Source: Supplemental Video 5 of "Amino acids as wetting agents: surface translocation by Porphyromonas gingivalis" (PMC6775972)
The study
The authors place P. gingivalis between soft agar medium and a coverslip in an anaerobic chamber slide, record the cells by time-lapse microscopy, and track individual cells to classify any movement.

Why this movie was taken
It is a control for the cell tracking. It shows no bacteria, but fluorescent polystyrene microspheres (fluorospheres), 1 µm in diameter, which cannot propel themselves. They were deposited in the chamber slide in the same way as the cells. Top panel, labelled Fluorescent: beads in green. Bottom panel, labelled DIC: transmitted light, grey. The bead pattern looks the same in both, apparently one field at slightly different magnifications. Scale bars: 5 µm (top), 10 µm (bottom). The printed clock runs from 00:00:00:00 to 00:00:29:22, apparently a video timecode (about 30 s); the supplement gives a 15 ms interval and 29 frames/s, so whether the clock is real time is unsure.

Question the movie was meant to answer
Does fluid flow from sample preparation, or anything else in the chamber, move passive particles the size of a cell?

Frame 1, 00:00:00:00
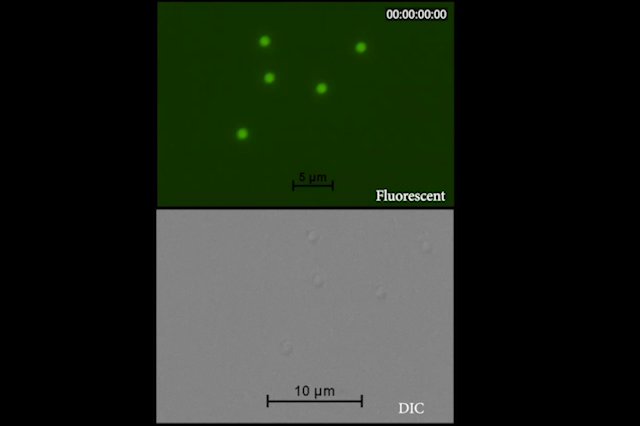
The system here is physical: passive 1 µm polystyrene beads stand in for P. gingivalis cells in the thin layer between soft agar and coverslip. P. gingivalis has no flagella and has traditionally been called non-motile, although some relatives in the Bacteroidetes glide over surfaces using motors coupled to the type IX secretion system, which P. gingivalis also has for exporting its gingipain proteases. Any displacement of a cell therefore has to be separated from drift, and beads have no metabolism, adhesins or motor to contribute.

Possible outside causes should leave different signatures. Flow or settling agar would carry neighbouring beads together in a similar direction, whereas thermal motion would jostle each independently. A free 1 µm bead in water would diffuse roughly a micrometre in a second, so beads that stay put would probably be held by the agar, the glass or a very thin liquid film.

At the start, five beads lie singly, about 5–8 µm from their nearest neighbours, and the same arrangement in DIC confirms that the fluorescent spots are the particles. All five are similarly focused, consistent with a shared shallow layer. Their spacing makes each easy to follow without bead contacts, but one frame cannot show whether they are moving.

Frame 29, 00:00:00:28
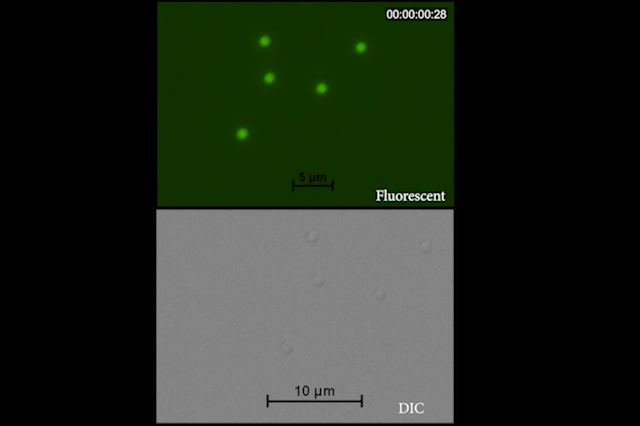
The beads stay in place, with no sign of flow, settling agar or free thermal wandering. All five keep their positions and spacing in fluorescence to within about 0.02 µm, a fiftieth of a bead diameter, and DIC shows no displacement beyond its noise.

This interval is about 1 s by the clock. Each camera image is held for about nine video frames, so only three new images span it. If those were taken 15 ms apart, the interval is about 0.05 s. A free bead in water would typically wander about 1.3 µm or 0.3 µm in those times, so even the shorter reading supports the earlier suggestion that the beads are held, probably pressed between agar and glass or stuck to one of them.

That restraint also limits the control: it argues against drift of the whole preparation, but a bead gripped by the surface could resist a weak flow that would move a more loosely held cell. Slow drift would also need longer to show.

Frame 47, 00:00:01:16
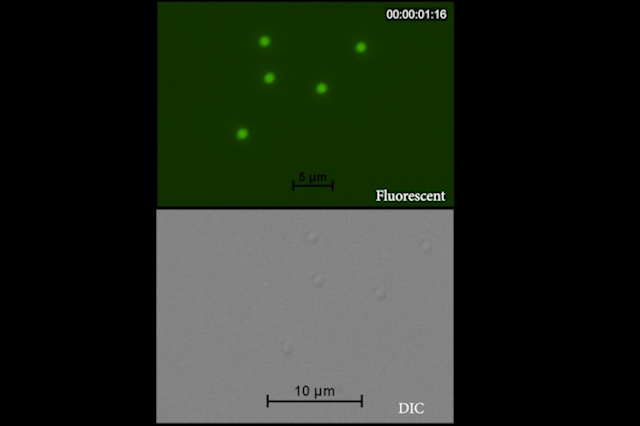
The beads remain held in place, so nothing in the chamber is visibly carrying them. All five keep their positions and spacing in fluorescence, and the faint changes in their DIC outlines are no larger than frame-to-frame noise, with no shared direction.

Since the start, about 1.5 s has passed by the clock, or only about 0.08 s if successive images are 15 ms apart. Staying within roughly 0.02 µm limits any steady drift of these beads to about 0.013 µm/s by the clock, or 0.25 µm/s on the shorter reading. For comparison, Flavobacterium johnsoniae, a gliding relative, averages about 1.7 µm/s on glass (PMC8986121), so transport at gliding speed would already be obvious here. Whether movement of a few micrometres per minute is already excluded depends on which time base is right, and a tracked cell that slow would need the longer record as its control.

The lack of independent jitter still fits beads gripped by agar or glass, but does not show which one holds them.

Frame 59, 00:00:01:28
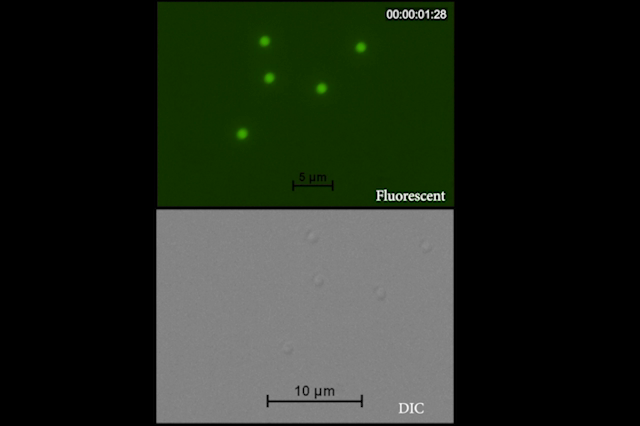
The beads stay where they were, so the chamber still shows no flow or agar movement able to carry these cell-sized particles. In fluorescence, all five keep their positions and spacing. Their faint DIC outlines shift by no more than about 0.03 µm, in differing directions, which points to low-contrast noise rather than transport.

The record now covers about 2 s by the clock, or about 0.1 s if images are 15 ms apart, lowering the limit on steady drift to roughly 0.01 µm/s (0.6 µm/min) by the clock, or 0.2 µm/s on the shorter reading. No bead has slipped loose or begun to wander, so whatever holds them is steady on this timescale. They also stay equally well focused, giving no hint that the agar is lifting or sinking around them. Slower creep remains untested.

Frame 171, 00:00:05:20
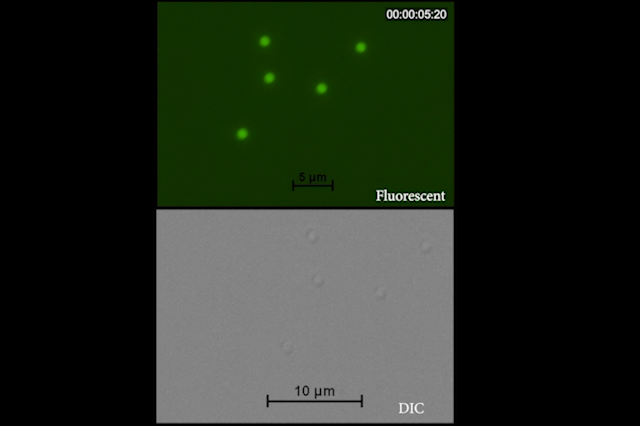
The beads remain held in place, and nothing in the chamber has begun to carry them. All five keep their positions, spacing and focus in fluorescence, while their DIC outlines flicker by no more than the noise, without a trend.

About 5.7 s have now passed by the clock, or about 0.3 s if images are 15 ms apart, so steady drift is below roughly 0.004 µm/s (0.2 µm/min) by the clock, or 0.07 µm/s (4 µm/min) on the shorter reading.

The longer record also tells us more about the restraint. Free beads would typically have wandered about 3 µm by now, or 0.7 µm on the shorter reading. Staying within about 0.02 µm implies mobility roughly a thousandfold lower or less, whereas drag from nearby surfaces usually slows a bead only several-fold. Contact or adhesion is therefore more likely than a merely narrow liquid layer, although the frames do not show the contact itself. This strengthens the earlier caution: the control rules out movement of whatever the beads are attached to better than it rules out weak flow past loosely held cells.

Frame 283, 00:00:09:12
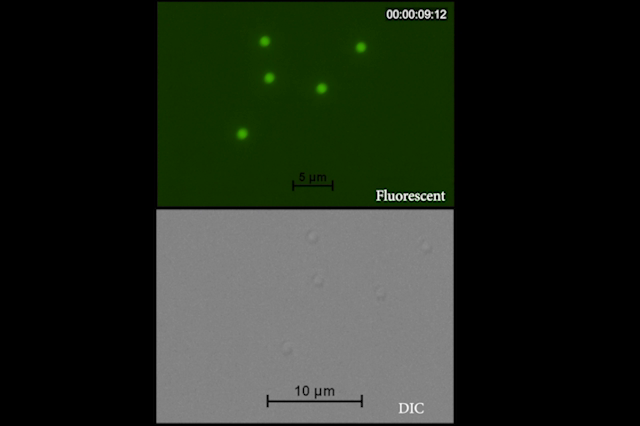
The beads are still held in place, so the chamber has neither begun to creep nor released a particle. All five keep their positions, spacing and focus in fluorescence, and their faint DIC outlines vary without a lasting shift.

The record now spans about 9.4 s by the clock, or about 0.5 s if images are 15 ms apart, which lowers the limit on steady drift to roughly 0.002 µm/s (0.13 µm/min) by the clock, or 0.04 µm/s (2.5 µm/min) on the shorter reading. A cell moving steadily more than a few micrometres per minute would now stand out against these beads on either time base.

The two panels may not have been recorded simultaneously, so fluorescence cannot be used to check the DIC flicker moment by moment; the flicker's failure to accumulate is the safer reason to read it as noise. The main caution remains: beads this firmly held are a weak test for flow past loosely attached cells.

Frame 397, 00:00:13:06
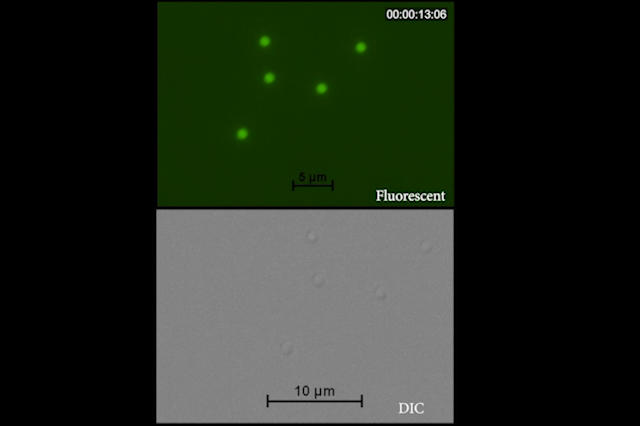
The beads remain held, with no drift, release or start of wandering. All five keep their positions, spacing and focus in fluorescence, and their faint DIC outlines flicker without any lasting shift.

With about 13.2 s elapsed by the clock, or about 0.7 s if images are 15 ms apart, steady drift of these beads is below roughly 0.0015 µm/s (0.1 µm/min) by the clock, or 0.03 µm/s (2 µm/min) on the shorter reading. Because the beads also hold still between the start and end of this interval, there is no sign of a stick-and-slip movement that returns them to their places.

What this says about the agar depends on what holds the beads. If they grip the agar, the agar bed is not moving either. If they are stuck to the coverslip, they would mainly report stage or glass drift, and the agar could creep past unnoticed. The frames do not show which surface holds them, so they cannot settle this.

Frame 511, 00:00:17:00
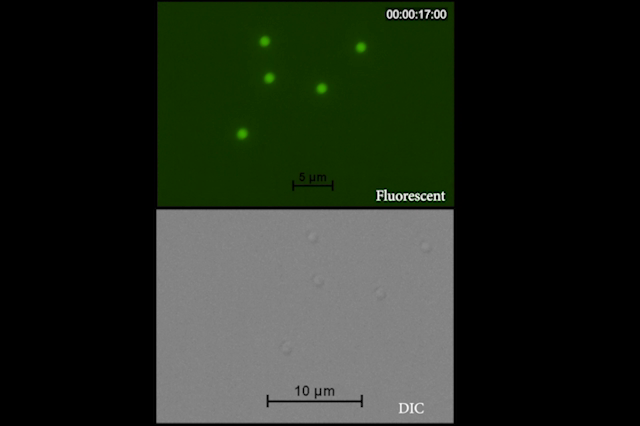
The beads remain held, with no onset of flow, creep or release. All five keep their positions, spacing and focus in fluorescence, while their faint DIC outlines flicker by up to about 0.1 µm, in differing directions even for neighbouring beads, and without a trend.

About 17 s have now passed by the clock, or about 0.85 s if images are 15 ms apart, so steady drift of these beads is below roughly 0.001 µm/s (0.07 µm/min) by the clock, or 0.024 µm/s (1.4 µm/min) on the shorter reading. The DIC flicker is also useful as a rough noise floor for tracking: a bead's apparent position typically changes by 0.02–0.05 µm from one image to the next and only rarely by 0.1 µm. If cells were tracked under similar contrast, steps of that size that do not add up over time would not be evidence of movement, whereas sustained displacement would be.

The beads sample only a patch about 15 µm across, so flow elsewhere in the chamber, such as near an edge or bubble, remains untested.

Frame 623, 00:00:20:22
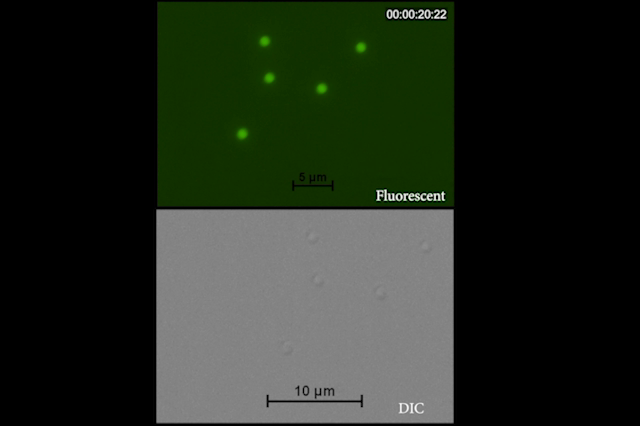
The beads remain held, and no detectable flow, creep or release began during this interval. All five keep their positions, spacing and focus in fluorescence to within about 0.02 µm, while their faint DIC outlines flicker without any lasting or shared shift.

About 20.7 s have now passed by the clock, or about 1 s if images are 15 ms apart, so average drift of these beads since the start is below roughly 0.001 µm/s (0.06 µm/min) by the clock, or 0.02 µm/s (1.2 µm/min) on the shorter reading.

The beads also cannot imitate everything that passively displaces bacteria. A dividing cell can be pushed by its neighbours or its sister, whereas beads neither grow nor divide. P. gingivalis typically doubles over several hours, so such pushing should be negligible within seconds but could matter over hours, as could agar drying or swelling. If cells were tracked for that long, this short record would be a weaker control for them.

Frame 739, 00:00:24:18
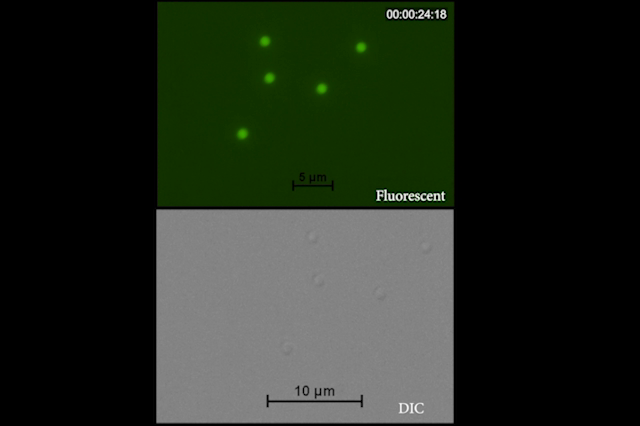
The beads remain held at the scale of a cell, with no release or wandering, but in fluorescence all five now sit about 0.02 µm to the same side of their earlier places. Their mutual spacing is unchanged and the printed labels have not moved, so this is a shared offset rather than jostling. It built up over this interval at roughly 0.2–0.3 µm/min by the clock, or twentyfold faster if images are 15 ms apart. Their DIC outlines show no matching shift. Slow stage or focus-related image drift is probably more likely than flow, because flow should move the particles in both views if these were recorded together, but creep of the surface holding the beads is not excluded.

The beads' shape sets another limit on the control. A uniform sphere looks the same however it turns, so these beads report travel but not rotation in place. P. gingivalis is a short rod, and a cell attached at one end could pivot or wobble passively in a way a bead would not reveal. The control therefore bears on net displacement of tracked cells more than on changes in their orientation.

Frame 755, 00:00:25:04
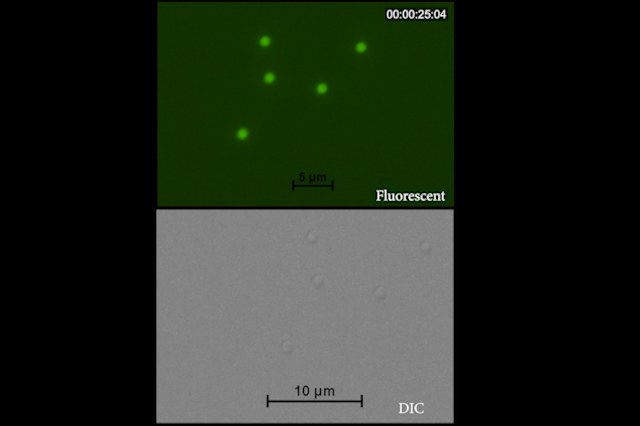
The beads remain held, with no flow, creep or release in this interval of about 0.5 s by the clock (about 0.03 s if images are 15 ms apart). All five keep their positions, spacing and focus in fluorescence, so the small shared offset reached just before has neither grown measurably nor reversed.

In DIC, each outline ends within about 0.04 µm of where it started, in differing directions, and the five together average only about 0.01 µm. That is the flicker expected from low contrast, not particles being carried. Only one or two new images separate the two moments, so this step is a weak test of anything slow.

The brevity matters for the cells: read over so short a window, noise of 0.02–0.04 µm would give an immobile particle an apparent speed of about 0.04–0.08 µm/s by the clock, and twenty times that, near gliding speed, if images are 15 ms apart. Only displacement that keeps accumulating would be evidence that a cell moves.

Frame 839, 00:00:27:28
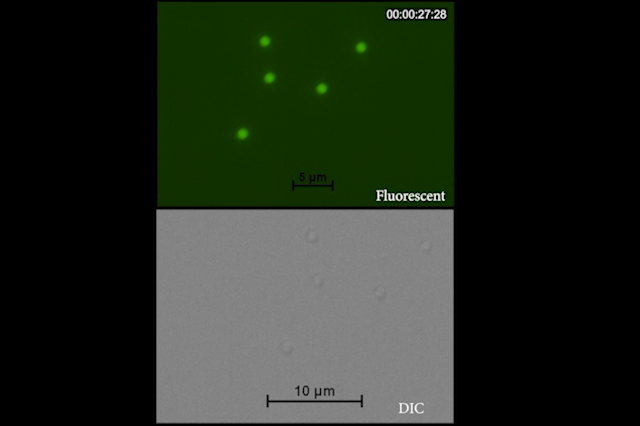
The beads remain held, and nothing has turned into transport. In fluorescence, all five keep their spacing and still sit about 0.02–0.04 µm to the same side of their starting places, hardly further than at the last step, so the offset is advancing slowly and unevenly, as small stage drift might. Their DIC outlines vary by less than 0.1 µm without a common direction.

About 28 s have now passed by the clock, or about 1.4 s if images are 15 ms apart, putting the average drift of these beads since the start near 0.001 µm/s (0.06 µm/min) by the clock, or 0.02 µm/s (1.1 µm/min) on the shorter reading.

Bead surface is a remaining difference: polystyrene lacks the fimbriae and surface polysaccharides of P. gingivalis, so cells may grip agar or glass differently. Killed cells, with a similar shape and a more similar surface, would probably be a closer passive control.

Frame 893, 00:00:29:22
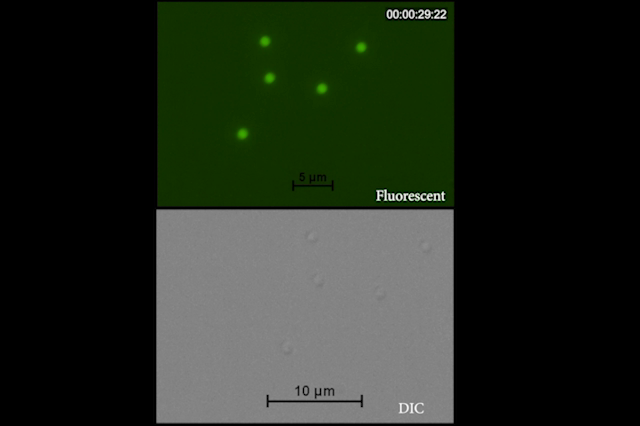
The beads remain held to the end of the record, so nothing in the chamber carries these passive, cell-sized particles over any distance that would resemble cell movement. All five keep their spacing and focus in fluorescence. They end 0.03–0.04 µm to the same side of where they began, a few hundredths of a bead diameter, while their DIC outlines flicker by less than 0.1 µm without a matching shift.

The record spans about 29.7 s by the clock, or about 1.5 s if images are 15 ms apart. Nearly all of the offset arose in the last third, at about 0.003 µm/s (0.2 µm/min) by the clock, or about 0.06 µm/s (3–4 µm/min) on the shorter reading. Continued for an hour at the clock rate it would reach about 10 µm, so slower or longer cell tracks would need a bead record of matching length.

For this patch, the answer to the control's question is no at the micrometre scale. The result makes general drift an unlikely source of sustained, micrometre-scale cell displacement on this timescale, but it does not by itself show that cells propel themselves, because firmly held beads remain a weak test for flow past looser cells.

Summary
The system is a passive stand-in for *P. gingivalis*: five separate 1 µm beads between soft agar and coverslip, able to move only if something moves them. From clock 00:00:00:00 to 00:00:29:22, none visibly travelled, slipped loose or wandered. The time base is uncertain: each camera image is held for about nine video frames, so about 100 images span about 30 s if the clock is real, or only 1.5 s if images are 15 ms apart. A free bead in water would typically diffuse about 7 µm or 1.6 µm over those times, yet all five stayed within about 0.02 µm until 00:00:20:22. They are therefore probably held by agar or glass, though the frames do not show which.

From about 00:00:20 onward, all five then shifted together in fluorescence, ending 0.03–0.04 µm to one side with their spacing unchanged, at about 0.2 µm/min by the clock. DIC shows no matching shift, so slow stage or image drift is more likely than flow.

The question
No: in this patch, neither flow nor anything else carries held, cell-sized particles over micrometres. The movie answers the question partly. The first and last frames show it best, with those at 00:00:01:28, 00:00:13:06 and 00:00:24:18 showing no large excursion. The same arrangement appears in both panels. For scale, in Supplemental Video 3, which has the same image cadence, one isolated *P. gingivalis* cell moves typically about 0.7 µm in 30 s of clock time, about twenty times the beads' final offset, and also turns.

The answer is clear for micrometre-scale transport of these beads over the record. It is incomplete for loosely attached cells, other parts of the chamber, rotation in place and tracks lasting minutes to hours. It makes general drift an unlikely cause of sustained displacement on this timescale, but without cells in view it cannot show self-propulsion.

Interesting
1. The beads show no detectable Brownian wandering. This could mean that agar or glass grips cell-sized objects, so a cell travelling here might have to overcome adhesion. I am confident of the restraint on either time base, but not of what causes it or whether cells share it. Imaging killed cells and coated beads, with markers in the agar and on the glass, would test this.

2. The beads share a late fluorescence shift of 0.03–0.04 µm that DIC does not show. I am fairly confident that the shift is in the movie, but not of its cause: stage drift, agar creep or a change in the fluorescence light path, with the panels perhaps recorded at different times. At the clock rate it would reach about 10 µm in an hour, which would matter in hour-long cell tracks. Recording both channels together for hours, with markers in agar and on glass, would separate these.

3. Immobile beads give apparent DIC steps of typically 0.02–0.05 µm and occasionally 0.1 µm, which over short intervals could resemble motility. I am confident of the steps, but less sure how they apply to cells, whose contrast differs. Tracking killed cells with the same software would set a threshold for net displacement.

